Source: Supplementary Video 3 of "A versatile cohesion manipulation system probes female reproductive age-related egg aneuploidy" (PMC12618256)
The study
The authors engineered mice in which the meiotic cohesin subunit REC8 carries a C-terminal FKBP12 F36V-mClover3 tag, so that it can be seen and degraded on demand in live oocytes, and use them to study chromosome errors linked to reproductive ageing.

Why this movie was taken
It is the untagged wild-type control (label "Wild-type") for a live-imaging comparison with oocytes from the knock-in mice, which are shown in a separate movie. No drug treatment is mentioned. One live oocyte, matured in vitro, is filmed in a single panel. Grey: microtubules (mNeonGreen-MAP4-MTBD). Magenta: chromosomes (H2B-mScarlet). Both markers are expressed from injected mRNA. Confocal time-lapse at 37 °C; the methods give one time point every 6 min and z stacks of about 40 µm with 1.5 µm spacing; how the stack is displayed is not stated. The printed clock runs from 0.0 to 14.8 h; what time zero marks is not stated. Scale bar 10 µm.

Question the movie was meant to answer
How do the microtubules and chromosomes of a wild-type oocyte behave during meiosis I, and with what timing?

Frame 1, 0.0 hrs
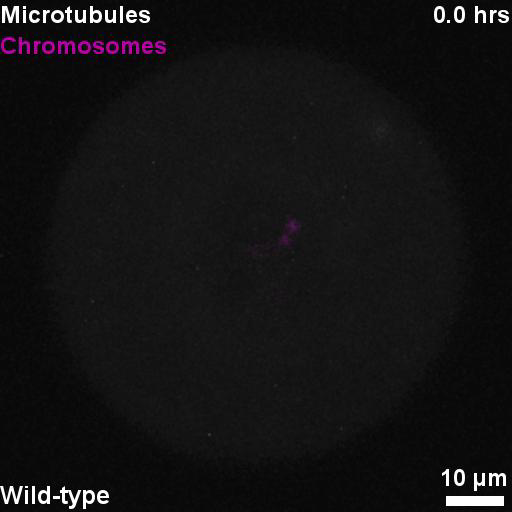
This is a fully grown mouse oocyte, roughly 70 µm across, poised to carry out meiosis I. Its 20 chromosome pairs are held as bivalents by crossovers and by REC8 cohesin along the chromosome arms. Mouse oocytes lack centrioles, so acentriolar microtubule-organising centres (aMTOCs) and chromatin-driven nucleation build the spindle. In other studies, the spindle becomes bipolar over several hours, actin carries it to the cortex, and separase then cleaves arm REC8, so that homologues part and one set leaves in a small polar body. Here REC8 is untagged, so this oocyte sets the normal course and timing against which the knock-in can be judged.

At time zero the oocyte has no spindle. MAP4-MTBD is spread almost evenly through the cytoplasm, as expected if there is no dense microtubule array to bind. H2B marks only a faint, irregular patch of chromatin near the cell centre, and individual bivalents cannot be resolved. The oocyte is therefore probably in late prophase arrest or close to nuclear envelope breakdown; without a clear nuclear outline I cannot say which. One brighter microtubule focus lies near the cortex, perhaps an aMTOC. Both reporters are dim, possibly because the injected mRNAs are still being translated, so sparse microtubules could be missed.

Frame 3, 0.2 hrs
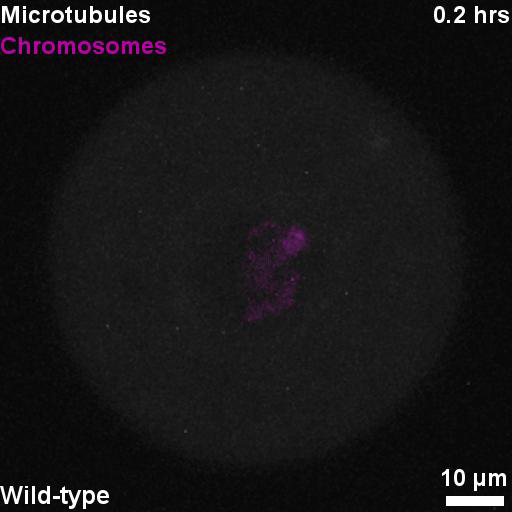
The oocyte is still before spindle assembly, and the main change is that its chromatin is becoming better labelled. Within about 12 minutes H2B reveals a patchy domain about 12 by 18 µm near the cell centre, with one dense clump where the brightest spot lay at time zero. The earlier small patch therefore under-represented the chromatin. Newly made H2B-mScarlet is probably maturing and loading onto chromatin that was already there, since the MAP4-MTBD background also rises, by about a fifth; a small focus shift could contribute, and real chromatin spreading is less likely.

The uneven, loose texture suggests chromatin not yet condensed into separate bivalents. MAP4-MTBD is nearly a tenth weaker in a zone about 12 µm across beside the chromatin, and the zone keeps its place from 0.1 to 0.2 h. An intact nucleus excluding the reporter is the likeliest explanation, so the oocyte is probably still in late prophase, although the contrast is only just above the background variation. The microtubule focus near the cortex persists, so it is a real structure, and no microtubule array has formed around the chromatin.

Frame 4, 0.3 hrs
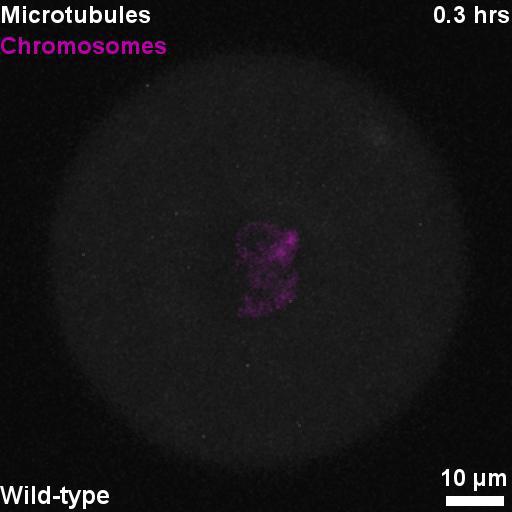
The oocyte is still before spindle assembly, with its nucleus probably intact, and its chromatin is shifting within an otherwise unchanged domain. Over about six minutes the dense clump goes from rounded to elongated with two lobes, while the thinner H2B-labelled material stays patchy and shows no separate bivalents. A thin H2B arc now outlines a rounded space about 6 µm across beside the clump, hinted at in the previous frame. This could be chromatin lying around the nucleolus, as in other fully grown oocytes, but nothing here labels the nucleolus, and a gap between loosely arranged chromosomes would look similar. The change in the clump may be chromatin movement, or the nucleus turning slightly.

H2B brightens further, with about a fifth more labelled area, while the MAP4-MTBD background barely changes, so reporter is probably still accumulating on chromatin. The zone beside the chromatin that lacks MAP4-MTBD stays in place and now stands out more clearly from the surrounding variation. That supports an intact nuclear envelope keeping the reporter out, and so a late prophase oocyte rather than one that has broken the envelope down. No microtubule array surrounds the chromatin, and the focus near the cortex persists.

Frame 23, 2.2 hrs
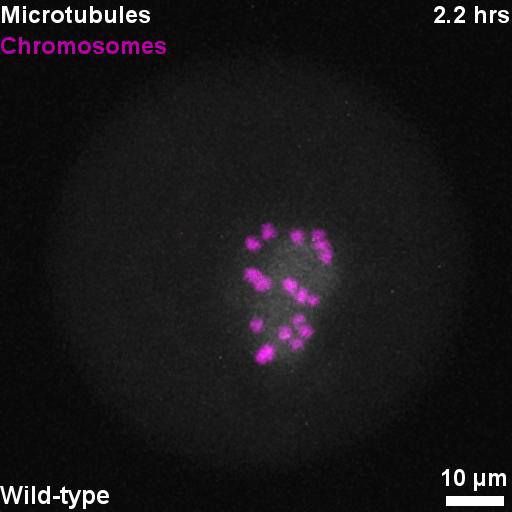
The oocyte has entered meiosis I: its nuclear envelope has broken down, its chromatin has condensed into separate chromosomes, and microtubules are assembling among them. The zone that excludes MAP4-MTBD beside the chromatin lasts until 0.9 h and is gone at 1.0 h, so the envelope most likely opened in those few minutes. By 0.8 h H2B-labelled chromatin has already drawn apart into a clump and a rounded shell, and by 1.2 h it is a bright, compact cluster in a MAP4-MTBD haze, with CDK1 and condensin probably driving the compaction.

The microtubule focus brightens from 0.5 h and moves inward until 0.8 h; at 0.9 h a focus of similar brightness abuts the chromatin and the cortical one is no longer there, as expected if an aMTOC is drawn in. A second, fainter focus also nears the chromatin. At 1.0 to 1.1 h microtubules spread between the chromatin lobes. In other mouse oocytes, aMTOCs stretch on the nuclear envelope and fragment further once it breaks down (PMC4501430).

The cluster holds until about 1.6 h, then opens by 1.9 h. Some 16 bodies, probably bivalents with a few hidden or overlapping, now spread over about 15 by 24 µm, many around the edge of a diffuse microtubule mass. In other mouse oocytes, a growing microtubule ball pushes chromosomes to its surface, which probably explains this. No poles or metaphase plate have formed.

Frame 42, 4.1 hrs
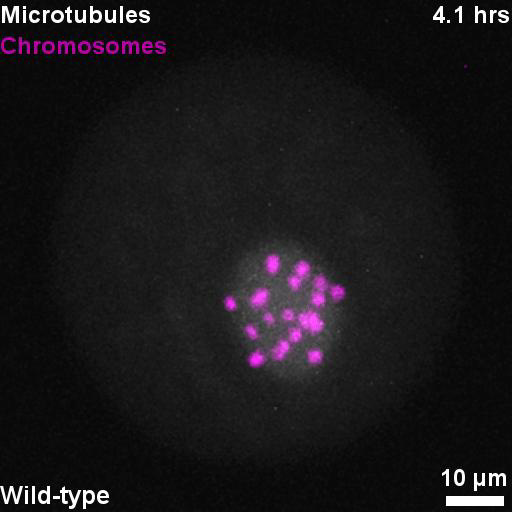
The oocyte is in prometaphase I: its microtubules gather into a single rounded mass, and the bivalents first spread over that mass and then start moving inward. The uneven, elongated array of 2.2 h rounds up by about 2.8 h, when roughly 20 H2B bodies can be told apart. That matches the expected 20 bivalents and suggests the 16 I counted earlier were an undercount from overlap. At 3.2 h many lie around the rim, which fits the microtubule-ball stage known from other mouse oocytes.

From about 3.5 h more bivalents appear over the interior, and by 3.8 to 4.1 h MAP4-MTBD extends past them as dim caps on two opposite sides of a mass about 20 by 24 µm. This is probably the start of bipolarisation, with kinesin-5 likely pushing aMTOCs and antiparallel microtubules apart, though a tilted ball could look similar. Bivalents keep changing places and form no plate, so stable biorientation is unlikely yet. The array has not approached the cortex clearly.

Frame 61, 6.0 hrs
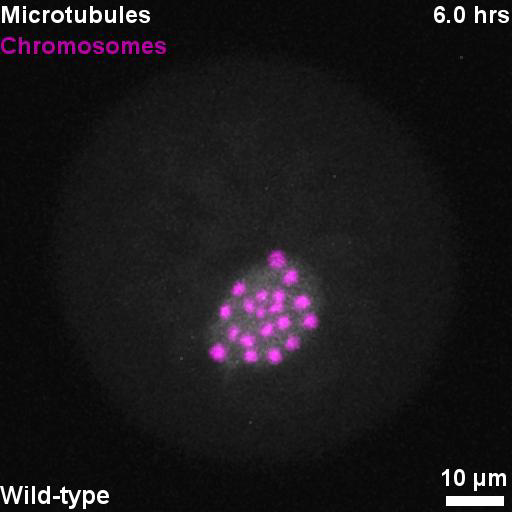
The oocyte stays in prometaphase I, with its bivalents drawing closer together within a microtubule array of nearly unchanged size. The 4.1 h caps remain until about 5.0 h, but by 5.4 h they have shrunk rather than sharpened into poles, so my suggestion of early bipolarisation is weaker. By 6.0 h the array is again an oval of about 25 by 20 µm, but with its long axis turned, and MAP4-MTBD extends modestly past the bivalents on two different flanks, with one faint wisp at an edge.

Bivalents regroup until about 5.4 h and form evenly spaced rows for a time near 5.0 h; afterwards several edge ones keep their relative places, and 19 or so lie spread across the array at 6.0 h. Lateral microtubule contacts and chromosome-arm motors are probably spacing them, while kinetochores keep making and correcting attachments. Alternatively, a spindle whose axis points toward the viewer would show its equator face-on and look much the same, so bipolarity remains undecided. The array drifts about 4 µm without nearing the cortex, and homologues have not separated.

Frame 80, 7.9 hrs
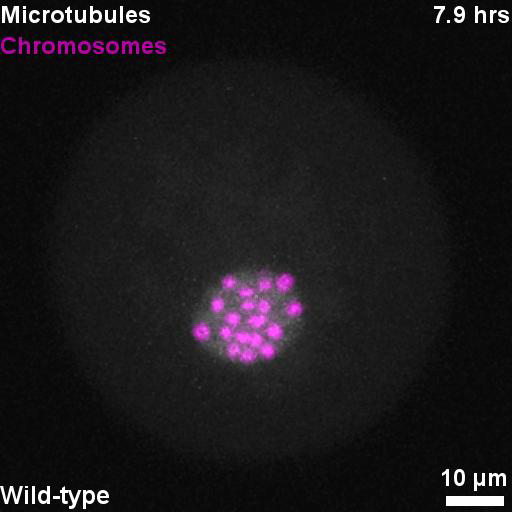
The oocyte is still in meiosis I with its homologues together, and its bivalents have settled into a more compact and more stable layout. Between 6.0 and about 7.0 h the tilted oval rounds up to roughly 16 by 19 µm. After that, the three outlying bivalents and several other edge ones keep their places, while those on one side of the interior crowd closer and partly overlap, leaving about 18 distinguishable.

This lasting order, small rounded bivalents and MAP4-MTBD between and just beyond them without distinct poles strengthen the end-on alternative: we may be looking down the axis of a bipolar spindle at its equator. Bivalents stretched between opposite poles would then look like dots, with kinetochore tension opposed by arm cohesin. Six to seven hours after the inferred envelope breakdown, this would fit known mouse timing, but a still unpolarised array is not excluded. The array shifts about 3 µm without clearly nearing the visible cortex; movement along the viewing axis would be missed.

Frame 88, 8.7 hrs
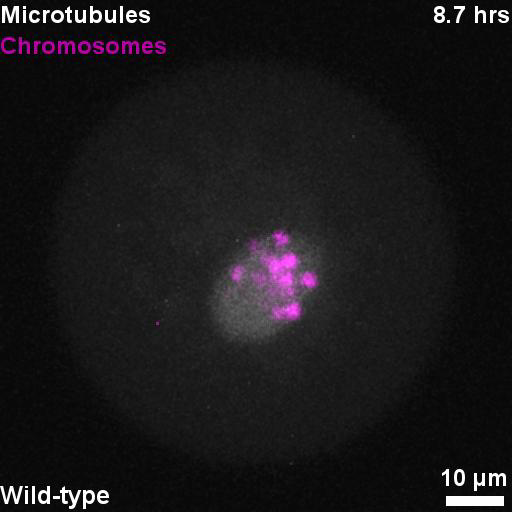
The oocyte's spindle is tipping over and revealing that it is very probably bipolar, with the bivalents gathered at its equator. Until about 8.2 h the bivalents keep their end-on layout. From 8.3 h a chromosome-free MAP4-MTBD region emerges on one flank, and by 8.6 to 8.7 h it forms a broad dome, with the bivalents foreshortened into a tilted band and dimmer microtubules beyond them. This strongly supports the end-on view I had left open and makes a still unpolarised array unlikely.

Several bivalents fade and only about a dozen stay distinct, probably because tilting takes them out of the displayed focal depth, so this is not chromosome loss. The faint MAP4-MTBD texture of the cytoplasm keeps its place while the spindle tips, so the spindle is probably turning within the oocyte rather than the whole oocyte rolling; actin and myosin forces could drive this. The spindle shifts about 6 µm, toward the cell centre rather than the visible cortex. No two sets of homologues move apart, so anaphase I is not evident and arm cohesion probably still holds.

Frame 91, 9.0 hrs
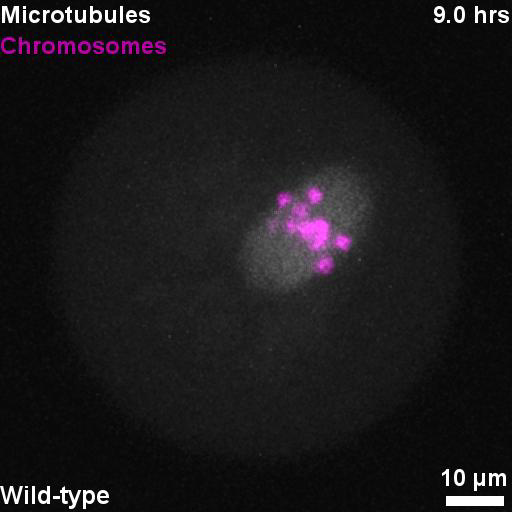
The oocyte now shows its meiosis I spindle almost side-on, confirming that it is bipolar. The second half-spindle emerges by 8.8 h and is clear by 8.9 h. At 9.0 h broad MAP4-MTBD domes lie on both sides of the bivalents, forming a barrel about 28 by 16 µm. The blunt ends fit poles organised by aMTOCs rather than centrioles.

The bivalents form a central band, merged in the middle as they overlap edge-on, but scattered enough along the axis to make a loose metaphase plate. Homologues have not separated, so arm REC8 is probably still intact.

The spindle centre shifts about 12 µm in roughly 18 minutes, passing near the cell centre, and the leading pole is now some 10 µm from the cortex. Actin-driven migration, pole first, would explain this. An oocyte rolling with an already off-centre spindle is less likely, because the faint microtubule texture of the cytoplasm does not travel with the spindle; that texture is weak, so some rolling cannot be excluded.

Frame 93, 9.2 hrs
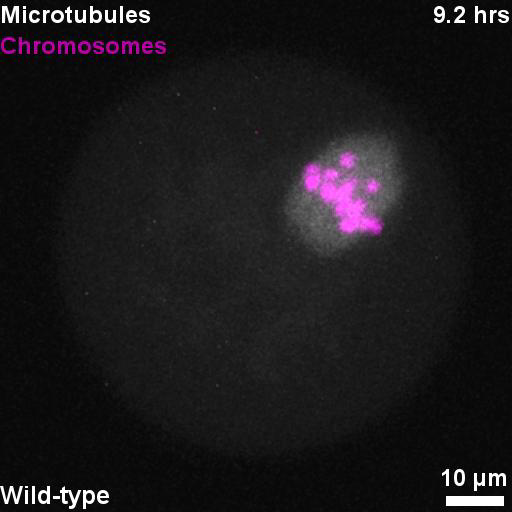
The bipolar spindle is heading pole-first toward the nearest cortex, with homologues still paired. Over about 12 minutes it shifts some 9 µm, mostly along its long axis and only slightly explained by drift of the oocyte, halving the gap between leading pole and cortex to roughly 5 µm. Such a position would help keep the future polar body small.

Actin-driven migration probably contributes. Relative to the oocyte's centre the spindle covers about 0.7 µm per minute, while the faint microtubule texture of the cytoplasm stays behind or shifts slightly the other way. Backflow around a moving spindle would do this, whereas a rolling oocyte should carry spindle and nearby cytoplasm together. The spindle may still have been off-centre along the viewing axis earlier.

The bivalents form a tighter band at 9.1 h. By 9.2 h H2B and MAP4-MTBD are brighter, the spindle looks shorter, about 26 rather than 29 µm, and two H2B bodies sit on the cortical side of the band. Renewed tilting or a change in depth explains this more easily than real shortening or loss of alignment. No two matching sets move apart, so anaphase I is not evident.

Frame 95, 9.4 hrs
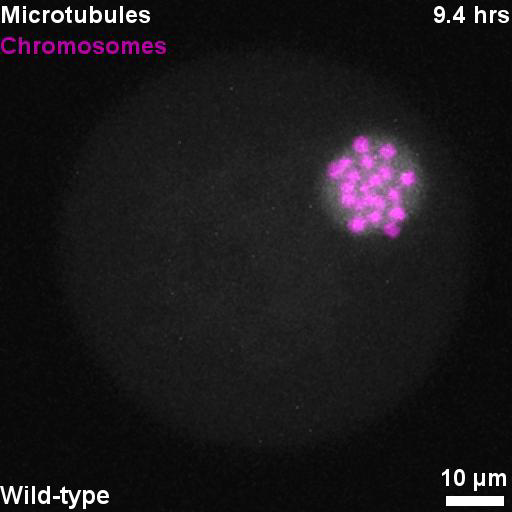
The oocyte's bipolar spindle has turned nearly end-on again, which confirms that the shortening and the two stray bivalents at 9.2 h were mostly tilt. By 9.3 h the merged band opens into separate bivalents. By 9.4 h about 18 to 20 lie across a round MAP4-MTBD disc some 18 to 20 µm wide, probably the equator seen face-on. Several edge bivalents keep their places, so the plate seems to turn as a unit while its attachments persist.

The spindle has gone from end-on through side-on to end-on within about an hour. It moves about 5 µm sideways here and slows after 9.3 h, with the gap to the cortex still near 5 µm. Its centre is now about 20 µm from the oocyte's centre, compared with some 7 µm at 7.9 h, as seen in this view. Because the cytoplasm's faint microtubule texture has not followed it, the spindle has more probably been moved and turned within the cell than carried by a rolling oocyte. Having arrived pole first, it now seems to lie roughly parallel to the visible cortex; cortical actin forces could turn it, though part of the path may run along the viewing axis.

No segregation is evident, although this view would hide an early separation of homologues along the spindle axis.

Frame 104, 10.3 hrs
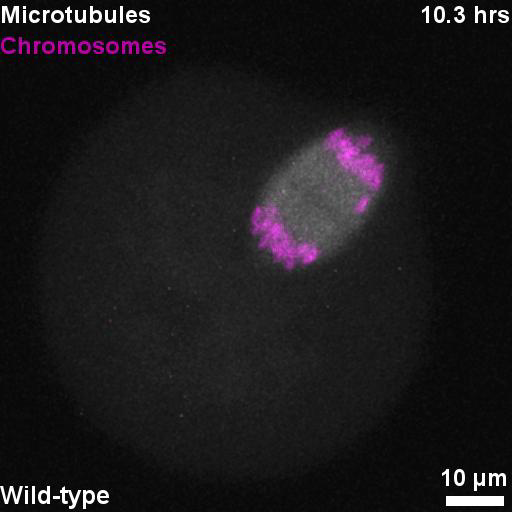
The oocyte has entered anaphase I: homologues have parted and moved toward opposite ends of the spindle. From 9.6 to 9.8 h about 20 rounded bivalents hold a regular end-on layout, and the tilting spindle still shows one compact plate at 10.1 h, so segregation was not hidden at 9.4 h. At 10.2 h H2B breaks into smaller, more numerous bodies, probably separating homologues. By 10.3 h two sets lie about 19 µm apart, with spindle microtubules filling the space between. Further turning toward side-on probably exaggerates the speed.

Known biology points to APC/C activating separase, which cleaves arm REC8 while shugoshin-PP2A protects it at centromeres. Onset is about nine hours after the nucleus opened, at the late end of the 7 to 9 h reported for mouse anaphase and polar body extrusion together (PMC6168559).

The spindle is about 31 µm long, only slightly longer than the 29 µm seen side-on at 9.1 h, so most of the separation so far is movement toward the poles. Its outer pole now meets the cortex, without an evident cleavage furrow. A dim line already crosses the spindle midway, probably where antiparallel microtubules overlap. One H2B body trails the cortical set by about 5 µm, a laggard that may still catch up.

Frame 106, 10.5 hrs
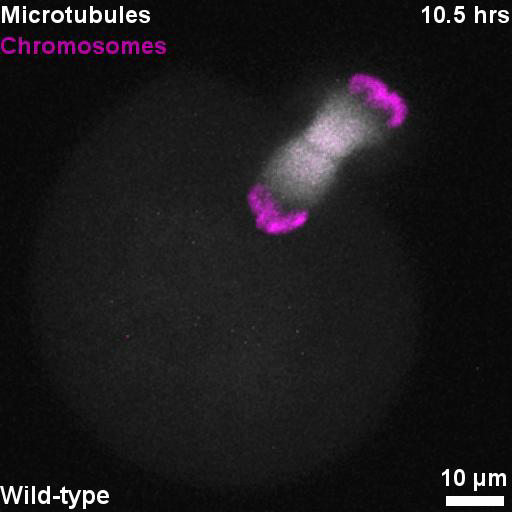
The oocyte has moved from anaphase I into early cytokinesis and is pushing one set of homologues out in a forming polar body. The two H2B sets go from about 19 to 25 to 27 µm apart, slowing markedly, and tighten into curved plates at the spindle ends. The dense microtubule array does not lengthen meanwhile, staying about 23 to 25 µm, and the chromosomes go from just inside its ends to just beyond them. Movement to the poles, with microtubules thinning there, therefore probably accounts for most of this gain, rather than spindle elongation. The laggard joins the cortical set at 10.4 h and is absorbed by 10.5 h, so it was only briefly delayed.

The cortex bulges about 6 µm beyond the oocyte's outline at 10.4 h and 12 µm at 10.5 h, carrying the cortical half of the spindle. In other mouse oocytes, loss of CDK1 activity at anaphase triggers formin-driven actin that pushes the spindle into the cortex (PMC6168559). The barrel narrows to a waist about 7 µm wide by 10.5 h, where a RhoA-driven actomyosin ring is probably pinching. MAP4-MTBD brightens as microtubules bundle, leaving a thin dim line across the midzone, perhaps where PRC1-rich antiparallel overlaps exclude the reporter. The faint H2B-channel tint there is probably bleed-through, as no distinct chromatin bridge is visible.

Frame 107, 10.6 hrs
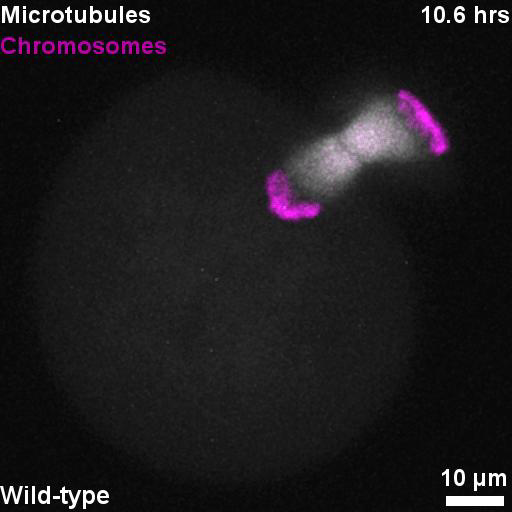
The oocyte is deepening cytokinesis while chromosome separation pauses. The two homologue sets stay about 27 µm apart, after gaining some 2 to 3 µm in the step before, and the dense microtubule array between them keeps its length of about 23 µm, although a little tilt could hide further growth.

The cortical set flattens into a thin plate about 13 µm long at the far side of the bulge, probably against the polar body cortex, while the oocyte's set stays a bent cup. No laggard reappears. The microtubule waist tightens only slightly, to roughly 6 to 7 µm, and has moved outward from the oocyte's centre by 2 to 3 µm, so more of the spindle now lies in the bulge.

MAP4-MTBD is brightest on both sides of the persistent midzone line and fades toward the chromosomes. Microtubules are probably bundling into a midzone, likely a midbody precursor, as the ring squeezes them. The spindle axis also swings by nearly 20°, partly because the oocyte is rolling and partly because the bulge leans over.

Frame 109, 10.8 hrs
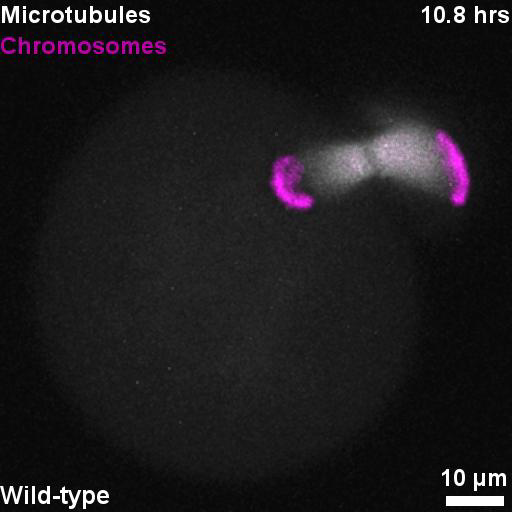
The oocyte is lengthening its anaphase spindle while the cleavage ring tightens around it. The two homologue sets go from about 27 to 29 µm apart, mostly after 10.7 h, and the microtubule array between them lengthens by about 2 µm. Anaphase B, the sliding apart of the two half-spindles, is therefore probably under way, although reduced tilt could account for this small gain.

The waist narrows to between 5 and 6 µm at the dark midzone line, where the ring is probably squeezing antiparallel microtubules toward a midbody. MAP4-MTBD fades near the oocyte's chromosomes, probably as kinetochore fibres disassemble, and the oocyte's half is now dimmer and slimmer than the polar body's half.

The oocyte's set moves only some 3 µm and curls into a tighter cup, whereas the cortical plate, still about 12 µm long, swings by roughly 10 µm. The forming polar body is therefore mostly pivoting about its neck, bending the spindle. The two compartments remain connected by microtubules, with no laggard visible.

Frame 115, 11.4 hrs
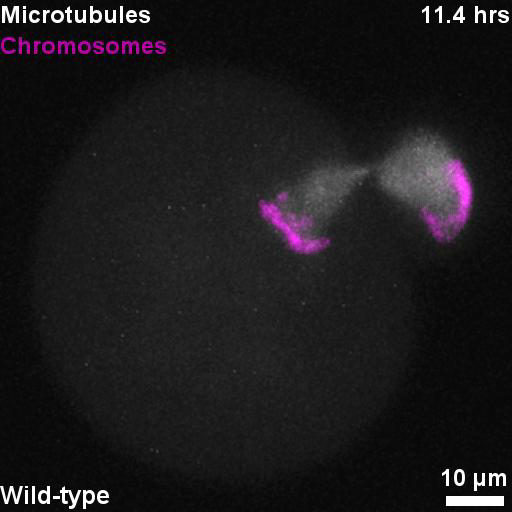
The oocyte is finishing cytokinesis: its ring has squeezed the spindle to a thread at the neck, nearly isolating the polar body. The waist narrows slowly from 6 to about 4 µm until 11.2 h, then both halves taper quickly to points, leaving less than 2 µm between them by 11.4 h. MAP4-MTBD almost vanishes there, probably because a compact midbody excludes it, so the remaining connection, and whether abscission has occurred, cannot be judged.

The homologue sets draw apart to about 31 µm at 11.2 h, then return to 29 µm as the spindle folds at the neck, from roughly 150° to 125°. Measured along the bend, the two halves together gain some 3 to 4 µm by 11.3 h, so anaphase B elongation probably continues slowly until the neck closes, although tilt could mimic part of it. The oocyte's set swings about 8 µm, so both halves now pivot, not just the polar body.

Microtubules thin most in the oocyte's half, probably as midzone bundles disassemble. The oocyte's chromosomes open from a cup into a ragged plate, perhaps loosening before meiosis II, while the polar body's set curls along its cortex. Both remain condensed.

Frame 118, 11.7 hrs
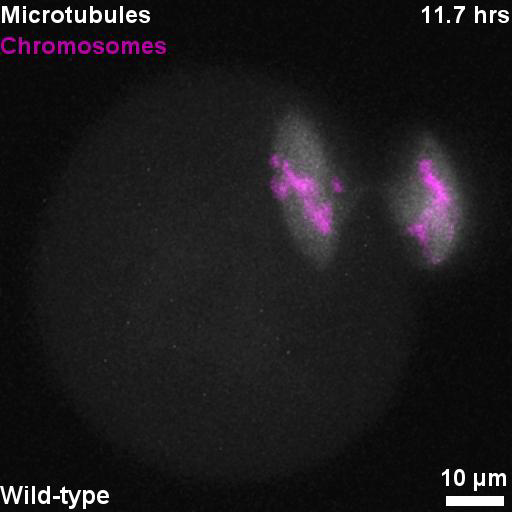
The oocyte is moving straight from meiosis I into meiosis II, dismantling its anaphase spindle and building a new one around its retained chromosomes. At 11.5 h MAP4-MTBD already extends beyond both ends of the chromosome plate, while a thin microtubule stalk still reaches the neck. By 11.6 h the array is a tapered spindle across the old axis, about 28 by 10 µm at 11.7 h, and the stalk has almost vanished. Midzone microtubules are probably disassembling as CDK1 activity recovers and favours spindle assembly, without intervening DNA replication. Whether abscission is complete remains unclear.

The chromosomes stay condensed but lie obliquely along the spindle, with one off to the side, so the tapered shape suggests bipolarity before alignment. Centromeric REC8 probably still holds sister chromatids together.

The polar body's microtubules also lengthen into a spindle-like array as its chromosomes leave the cortex, probably sharing the same cell-cycle state. The two sets now lie only about 23 to 24 µm apart, so anaphase elongation is over.

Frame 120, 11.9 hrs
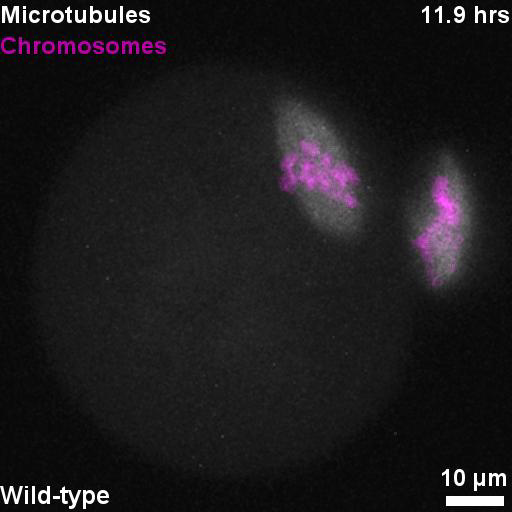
The oocyte is starting to organise its chromosomes on the meiosis II spindle: they shift from an oblique string toward a broad cluster around the spindle middle, a prometaphase II arrangement. By 11.8 h the H2B string loosens into several clumps, and by 11.9 h these regroup with the former outlier among them, still spread over about 13 µm along the axis. Sister kinetochores are probably capturing microtubules from opposite poles while centromeric REC8 resists them, although a changed viewing angle could account for some of the regrouping.

The spindle stays near 28 µm long, swings by roughly 20° and moves some 4 µm outward, becoming more parallel to the nearby cortex. Cortical actin forces may position it, but rolling could contribute.

The neck stalk is no longer visible, and the polar body's neck-facing microtubules shrink, so residual midzone bundles are probably disassembling; abscission remains unproven. The polar body's array lengthens slightly to about 24 µm, but its chromosomes stay bent along it and less centred than the oocyte's.

